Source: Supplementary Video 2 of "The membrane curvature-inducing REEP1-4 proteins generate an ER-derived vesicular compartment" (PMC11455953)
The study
REEP proteins bend membranes, and some shape the endoplasmic reticulum (ER), a network of tubules and sheets. The authors ask where the less studied members REEP1-4 are located in human cells, and what determines that location.

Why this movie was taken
It is part of the live-cell description of REEP1. Live human U2OS cells stably express REEP1 fused to mCherry (REEP1-mCh, magenta) and are stained with DiOC6 (green), a lipophilic dye used here to show ER membranes. One merged confocal panel. The label says images were taken every 2 s for 2 min; the file has 39 frames, fewer than that would give, so the time per file frame is uncertain. No clock is printed. Scale bar 2 µm. The opening frame carries a text label, and white circles drawn by the authors mark examples of REEP1-mCh signal they chose to highlight. The large round green bodies are not identified by the label or caption.

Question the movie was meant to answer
How does the REEP1-mCh signal behave over time, and how does its position relate to the DiOC6-stained ER?

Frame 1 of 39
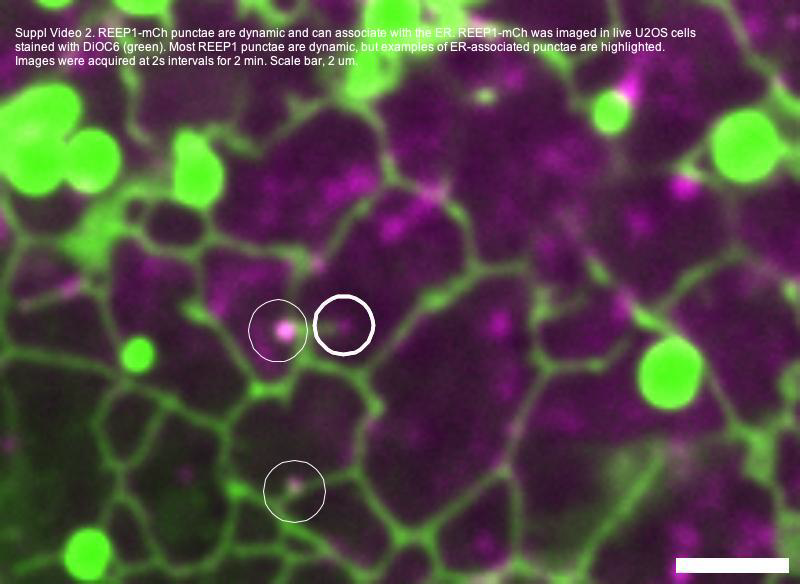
The thin edge of a U2OS cell holds a peripheral ER network, in which membrane tubules meet mostly at three-way junctions and enclose polygons of cytoplasm. In living cells, such tubules normally slide, fuse and regrow, while curvature-shaping proteins such as REEP5 keep them narrow. REEP1 belongs to the same family, so an ER-resident REEP1 would be expected to outline the tubules marked by DiOC6. The experiment tests whether it does, and whether REEP1 moves with the ER or independently of it.

At this moment the network is intact, with continuous tubules and a few wider patches. REEP1-mCh does not trace it. Instead, REEP1 sits in small puncta and blurrier clusters over a diffuse haze, many of them inside the polygons, away from any sharp tubule. Some puncta do lie against ER: the brightest circled one is beside a tubule, and a fainter one coincides with DiOC6 signal. The dim, boldly circled punctum sits at the end of a faint ER stub that leaves the corner beside the brightest one, as a growing tip might. The puncta are near the resolution limit, so they could be small vesicles, and a single frame cannot separate attachment from chance proximity. The round DiOC6-bright bodies, about 0.5 to 1.3 µm across, are probably rounded mitochondria, since rod-shaped bodies of similar brightness appear in another cell of this study; lipid droplets remain possible. One has REEP1 signal at its edge.

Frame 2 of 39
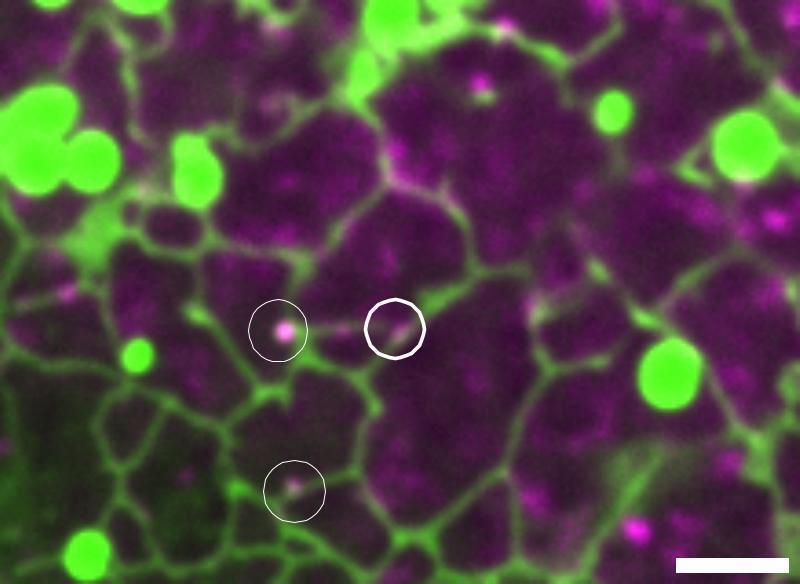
REEP1 puncta split into two behaviours over this interval, while most of the ER network kept its shape. The two thinly circled puncta stay where they were, at or against the ER, and this persistence makes attachment more likely than chance proximity. Many others have gone or been replaced: the signal at the edge of the round body is lost, clusters inside polygons have dispersed, and new bright spots have appeared. These probably move too far between frames to be matched, or leave the focal plane.

The boldly circled punctum has moved about 1.0 µm to a neighbouring tubule, and the ER stub that ended at it has lengthened into a faint, REEP1-tinged strand running from the corner beside the bright stationary punctum toward it, almost closing off a small polygon. The ER is therefore probably extending a tubule with REEP1 at or near its tip, pulled along a microtubule. Whether the tip has fused with its neighbour or merely lies over it is not visible, and a vesicle travelling along a tubule newly in focus remains possible.

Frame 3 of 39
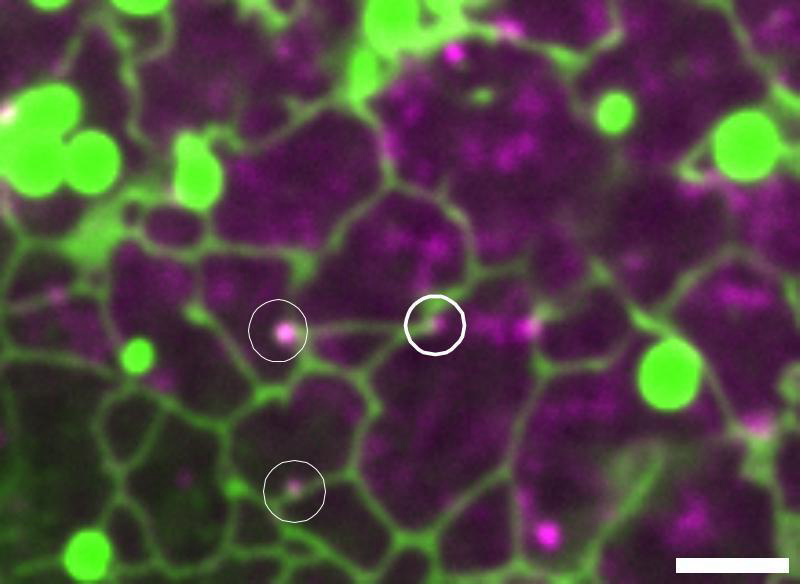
The growing ER strand now crosses the whole gap as a continuous DiOC6-positive tubule and meets its neighbour, so it was not a passing contact. Contact is not yet proof of a junction: the new tubule could have fused there or could be passing over or under its neighbour. The boldly circled REEP1 punctum favours passage, because it did not stop at the meeting point. It advanced about another 0.7 µm in the same direction, just beyond the neighbouring tubule, with ER still touching it. REEP1 therefore seems concentrated on something travelling with or just ahead of the ER tip, probably a tethered vesicle or the tip membrane itself, rather than being a fixed coat along the tubule behind.

Elsewhere the association is brief. A small DiOC6-positive spot that had REEP1 beside it stays put while the REEP1 signal leaves, perhaps becoming the bright punctum about 0.7 µm away. REEP1 also fades from an ER junction it had tinged. The two thinly circled puncta remain at their ER sites for a third frame, strengthening the case for tethering there.

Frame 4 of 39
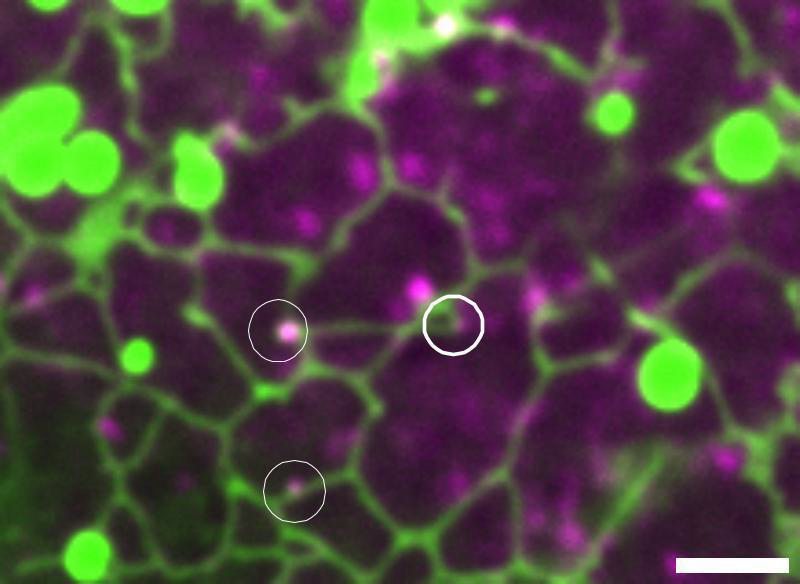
The ER follows the boldly circled REEP1 punctum with a short outgrowth beyond the tubule it has just crossed. The punctum has slowed, advancing only about 0.4 µm compared with 0.7 to 1.0 µm before, and it has dimmed. A small hooked ER protrusion reaches it from the crossing point, with REEP1 at the far edge. This favours a REEP1-bearing structure coupled to a growing ER tip over a vesicle moving freely, though a vesicle tethered to the ER would look the same. The motor or microtubule end pulling it is unseen. The strand behind remains in place, still without a REEP1 coat.

Other puncta move more independently. A bright one now sits beside the same crossing, having moved there or entered focus, and another probably moved about 0.5 µm onto a DiOC6-rich patch. REEP1 next to a tubule end shifted by a similar distance while the ER there barely moved. The two thinly circled puncta hold their ER sites.

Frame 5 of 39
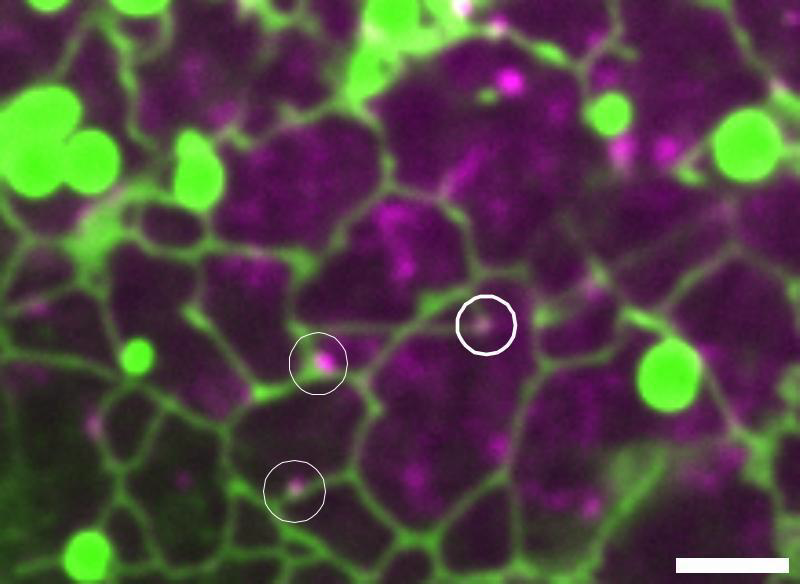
The ER is now extending a tubule with REEP1 at its tip. The hooked protrusion has given way to a thin, straight DiOC6-positive strand continuing beyond the crossed tubule, in line with the strand behind it, and the boldly circled punctum sits at its far end, about 0.4 µm further on. The two segments look like one straight tubule that crossed its neighbour without stopping. Membrane and REEP1 advancing together strengthens the case for coupling. A motor or growing microtubule end is probably pulling the tip, with REEP1 either in the ER membrane there or on a tethered vesicle.

The upper thinly circled punctum, if the authors' circle follows the same one, has shifted about 0.85 µm yet still touches ER at a nearby corner. Its attachment there is therefore not fixed: the punctum can move and keep or regain ER contact. The lower one stays put.

Inside the polygons, REEP1 forms elongated streaks where there were separate spots, perhaps carriers blurred by moving during the scan, or short tubules.

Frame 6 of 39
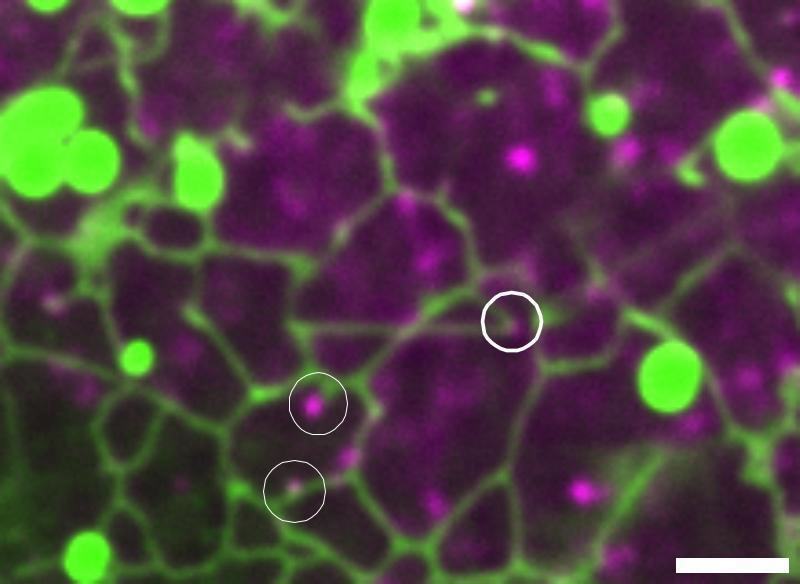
The ER tubule keeps growing with REEP1 at its tip. The DiOC6-positive strand has lengthened by about 0.6 µm, a little more than in the step before, and the boldly circled punctum, now dim, still caps its far edge. It is nearing the next ER tubule, where the tip could fuse, but no connection is visible yet. Advance along one straight line fits pulling along a microtubule, which is not labelled here; in cultured cells, sliding along existing microtubules, usually motor-driven, is the main form of ER motility (PMC7090928).

The upper thinly circled punctum has moved about 0.8 µm across an ER tubule into the neighbouring polygon. It has no clear DiOC6 signal of its own, but a short ER protrusion now points to it from the tubule it crossed, so it may still be loosely attached. It is in any case not part of a fixed ER domain. The lower circled punctum stays put. A bright punctum inside a large polygon probably moved about 1.4 µm without ER following, while the DiOC6 spot beside its former position stayed. The REEP1 streaks have broken up or vanished, which favours clustered, moving carriers over stable tubules.

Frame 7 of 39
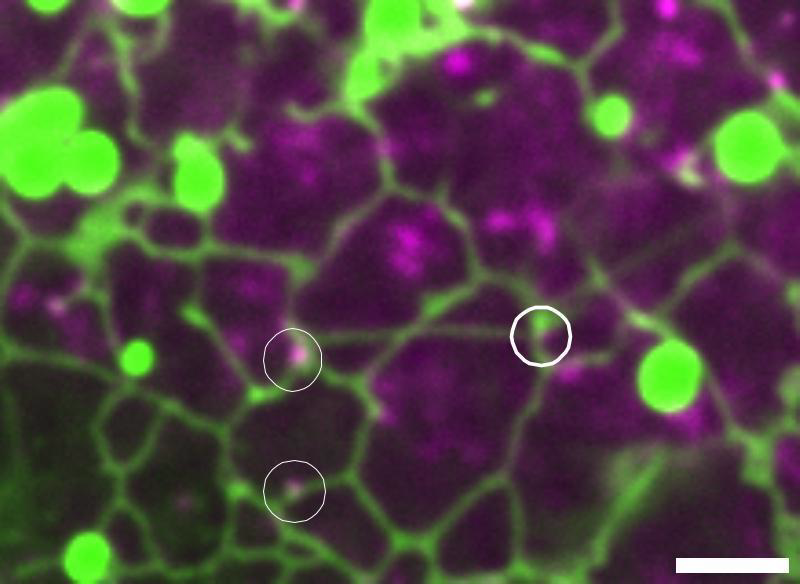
The growing ER tubule appears to have reached its target. Its straight DiOC6-positive strand now runs unbroken from the corner where it began, across the first tubule, to a bright membrane node about 4.5 µm away, where it meets two other tubules: one rising from the corner below, and an arc arriving from the junction above. The ER thus seems to gain a junction and close off small polygons, as expected when tips meet and fuse, probably through atlastins, although membrane continuity is not resolved.

REEP1 did not stop short of the node or spread into it. The boldly circled punctum advanced another 0.5 to 0.6 µm and, as dim as before, now lies at the far side of the node, still in line with the tubule. A brighter REEP1 spot on the tubule about 0.6 µm below is probably a different punctum. This fits a carrier or tip component that stays at the leading edge rather than coating the tubule.

The upper thinly circled punctum has moved about 0.9 to 1.0 µm back onto ER, overlapping DiOC6 signal at a bent corner, so its separation was brief. The lower one holds its place. Inside the polygons, bright single puncta have disappeared and irregular clusters have appeared, while most surrounding tubules barely moved.

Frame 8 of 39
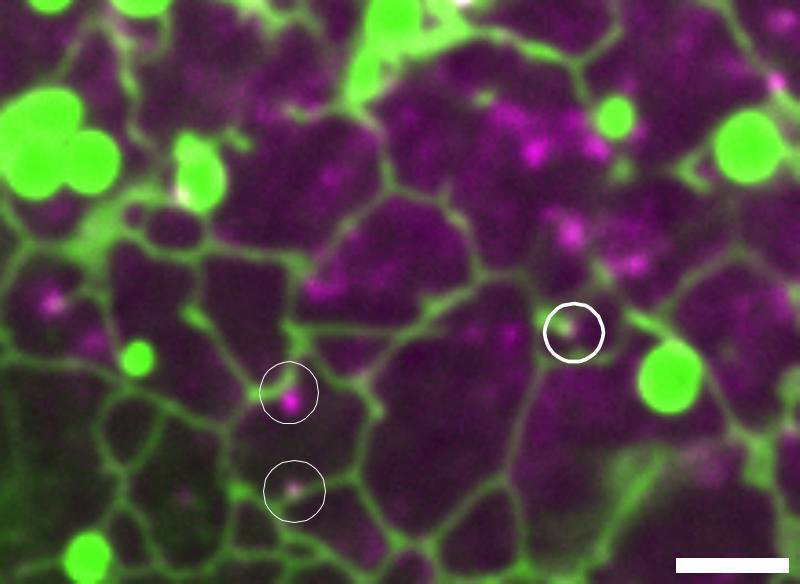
The long ER tubule breaks behind its tip: the straight strand between the crossed tubule and the membrane node is gone within one frame, merging the small polygon beneath the arc with its larger neighbour. A short stub, in line with the lost strand, remains beyond the crossed tubule. This favours detachment and recoil over sideways sliding or loss of focus, so the connection at the node did not hold, or the tubule broke elsewhere along its length. The older segment on the other side of the crossing and the node's other tubules remain, as they would if that crossing had become a real junction.

The node now carries a short DiOC6-positive bud, with REEP1 at its far edge, about 0.5 µm beyond its previous position. The punctum and tip membrane thus seem to have continued in roughly the original direction after the strand behind was lost, supporting coupling of REEP1 to the ER tip.

The upper thinly circled punctum moved about 0.8 µm, and a hooked ER strand now reaches it, with REEP1 just beyond the membrane: a second tip-like arrangement. The lower one stays put. Unattached clusters inside the polygons again rearrange much faster than the tubules around them.

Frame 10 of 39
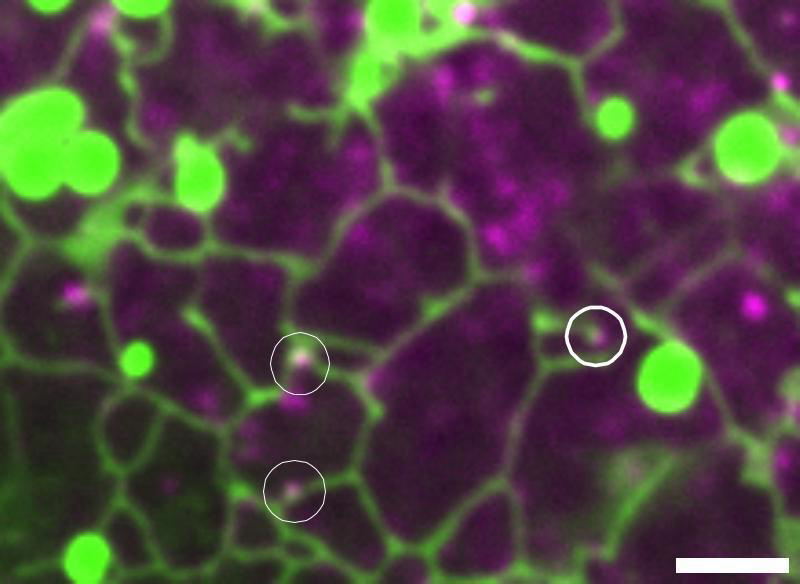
The ER tip beyond the membrane node is growing again, with REEP1 still at its leading edge. The short bud barely advanced at first, then stretched into a thin DiOC6-positive strand as the boldly circled punctum moved on by roughly 0.6 µm in all. The shared pause and advance strengthens the case for coupling, through REEP1 either in the tip membrane or on a tethered carrier; the force probably comes from an unseen motor or microtubule.

The upper thinly circled punctum, if it is the same one, travelled about 0.8 µm from beside the hooked strand onto a neighbouring tubule, where it overlaps DiOC6. REEP1 signal also remains near its old position, so identity is uncertain. The hook shortened before that move, so its apparent tip outgrowth was brief. Next to it, a cross-tubule slid sideways, narrowing the polygon below.

The lower punctum remains fixed. In the large polygon, REEP1 briefly overlapped a small DiOC6 spot before both faded, perhaps leaving focus together.

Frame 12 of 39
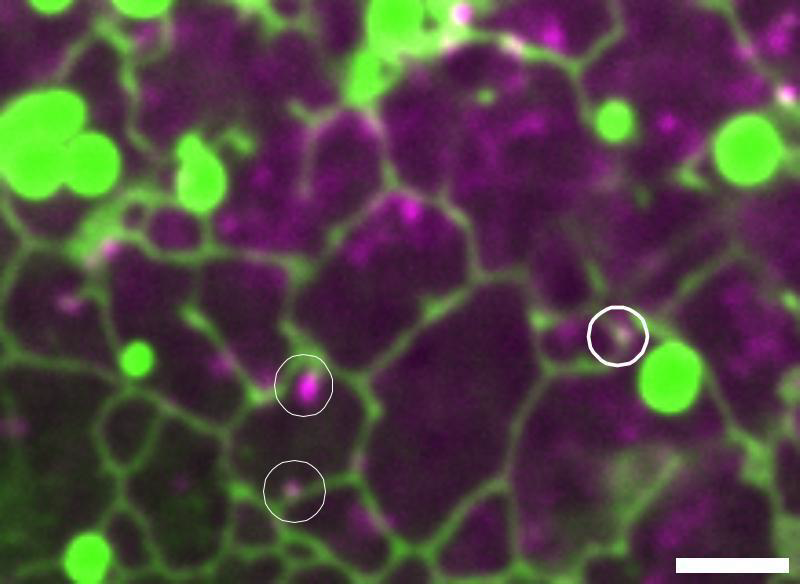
The ER is remodelling near two of the REEP1 sites. Beside the upper thinly circled punctum, two nearly parallel tubules have come together, eliminating the narrow polygon between them, probably by sliding and merging. The REEP1 punctum moved about 0.5 µm as this happened and became much brighter at the ER's edge, perhaps by merging with the nearby spot just below it, or by coming into focus.

The boldly circled REEP1 punctum advanced about 0.4 µm and now overlaps its own small DiOC6 signal, almost touching the tubule beside the round body. The ER strand that links it back to the membrane node has become much fainter, so the tip may be pulling a very thin tubule or coming free of it. Fusion with the tubule ahead is not resolved.

By contrast, a short ER stub below the sheet-like patch lengthened and shifted sideways into an arched tubule with only a faint REEP1 tinge and no bright cap. A prominent REEP1 punctum is therefore probably not required for extension. A REEP1 cluster appeared inside the large polygon, then gave way to a spot at its ER border, while that border barely moved. The lower circled punctum stays put.

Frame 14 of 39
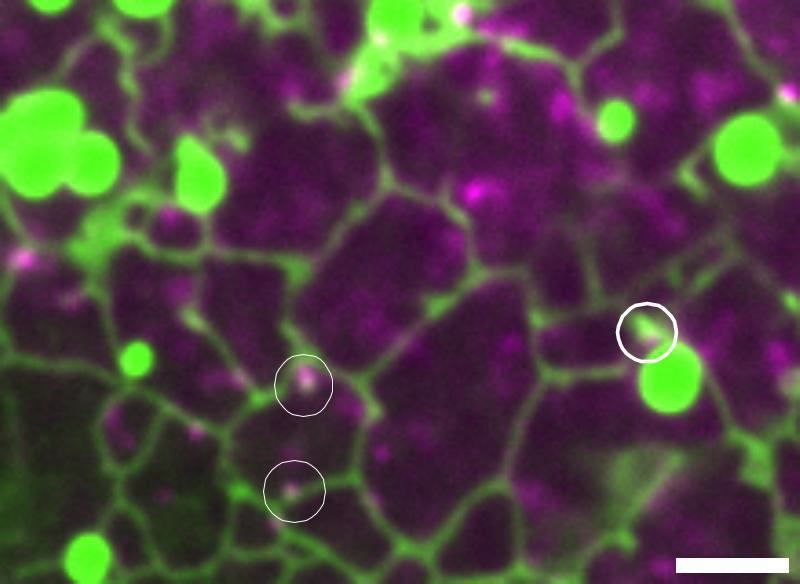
The boldly circled REEP1 punctum has reached the round DiOC6-bright body. It advanced about 0.5 µm, a little faster in the second half, and carries a small DiOC6-positive spot with it. It now lies between the body's rim and the short, thick ER segment that was already attached there, so the tip has arrived at existing ER rather than built that segment. The strand behind it is barely above background, and the tip may already be separated from the membrane node. Contact with a probable mitochondrion or lipid droplet is visible; a functional contact site is not. A REEP1 patch beside the body came and went, so carriers also pass this spot independently.

The arched tubule below the sheet-like patch has vanished, leaving a short stub. It probably retracted, though leaving focus is possible, so that extension was brief.

The upper thinly circled punctum held its place but dimmed and now overlaps DiOC6, making a focus change more likely than a merger as the cause of its brightening. The lower one is fixed. Bright REEP1 spots in the central polygons shifted or were replaced without the bordering ER moving.

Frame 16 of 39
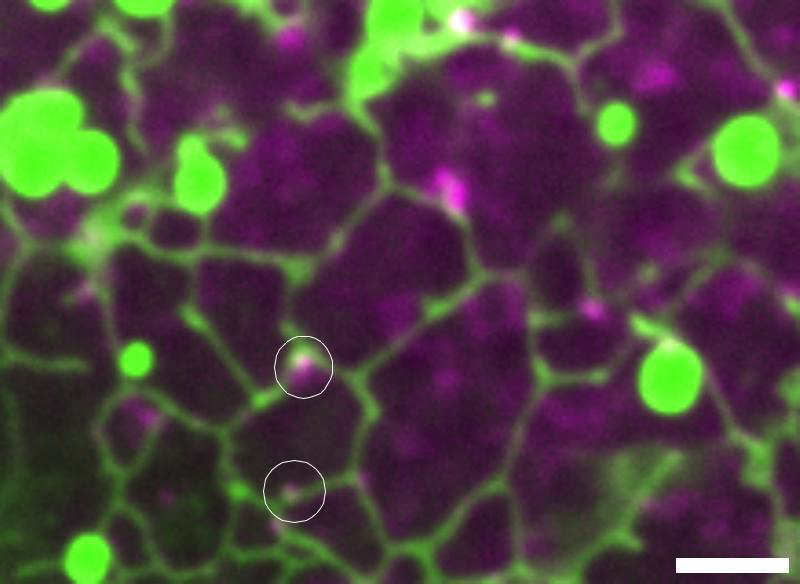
REEP1 stays at the round DiOC6-bright body after the growing ER tip arrived there. A pale spot of overlapping REEP1 and DiOC6 persists where the older, thick ER segment meets the body's rim, after the authors' bold circle ends. The tracked punctum has therefore probably stopped rather than left, although glare from the body could hide a departure. The thin strand that had linked the tip back to the membrane node is essentially gone, leaving a short stub at the node, so this outgrowth left no visible lasting tubule.

The network also loses other connections. At the far side of the field, a tubule pulled away from the junction beside the small round body, opening a gap of about 0.5 µm that persisted. No REEP1 punctum marks the break. A tubule below the lost strand also drew back from the larger body.

The upper circled punctum moved about 0.3 µm, then stopped, brightening against a DiOC6-rich spot; the lower one is fixed. Another REEP1 punctum probably travelled about 0.8 µm along a faint tubule to its base near the node, behaving more like a mobile carrier on or beside ER than a tip component. An elongated REEP1 cluster now abuts ER beside the central polygon, but its source cannot be traced.

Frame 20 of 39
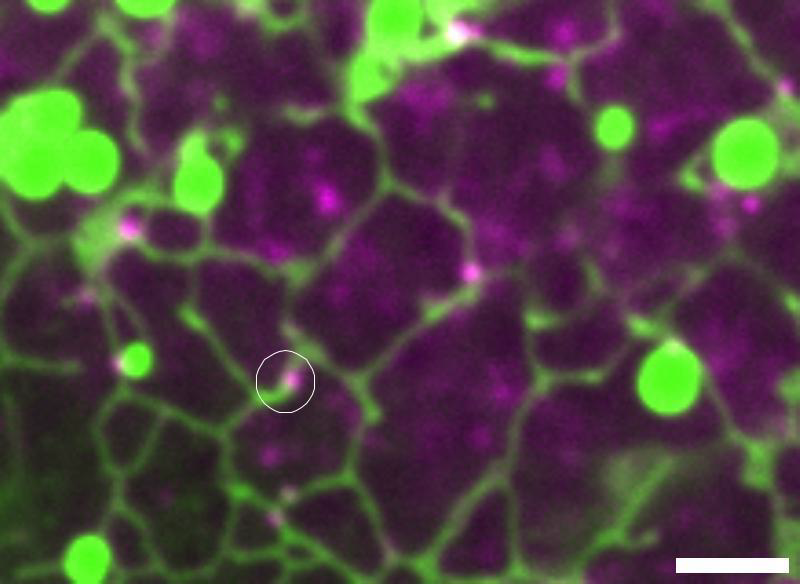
The upper circled REEP1 punctum stays with one thin piece of ER while the tubules around it rearrange. It shifts only about 0.3 µm at a time, back and forth, and ends on a short, hooked DiOC6-positive strand rising from the tubule junction below. A fainter continuation of that strand still seems to reach the neighbouring tubule, which now passes about half a micrometre away. The punctum is therefore probably on, or tethered to, a slender link between two tubules rather than at a free tip.

The lower punctum remains faintly at its ER site although its circle has ended, and a second REEP1 punctum is now visible about 0.4 µm away on the adjoining tubule. The pale spot on the large round body's rim persists.

Other REEP1 contacts are brief. The elongated cluster leaves the central tubule, and bright puncta then appear on the opposite tubule, at its junction, and finally inside one polygon and at another junction. Steps of 1–2 µm make identity uncertain, but the ER scarcely follows, consistent with mobile carriers. A short ER branch shows where the cluster had been, faintly lengthening, then shortening. REEP1 also flashes at one small round body's edge, then appears beside another.

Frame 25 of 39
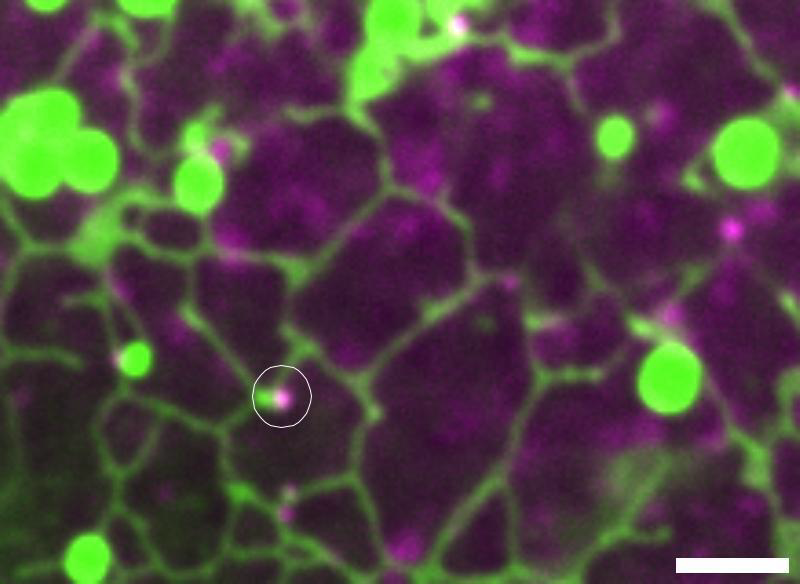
The upper circled REEP1 punctum settles beside a DiOC6-bright ER junction. It first moved about 0.4 µm to the neighbouring tubule, where it overlapped DiOC6 signal, then returned about 0.6 µm within one frame and has stayed next to the junction for the last three or four frames. A faint, thin ER strand, about 1 µm long, now runs from there to the same neighbouring tubule, so the punctum probably slid out and back along a slender link rather than riding a free tip. A tethered vesicle would look the same as REEP1 in that membrane.

Other REEP1 contacts also last: the lower site and its close neighbour hold, as do signals at the DiOC6-rich sheet and a small round body's edge. At the large round body, the rim spot fades by the end while REEP1 appears about 0.5 µm away, so an arrest of the punctum there, if real, was not permanent.

Meanwhile REEP1 leaves the central junction without altering it, and a fainter punctum later appears on its short side branch. Inside the polygons, REEP1 clusters keep reshuffling within a nearly unchanged ER network, as expected if they are mostly separate carriers.

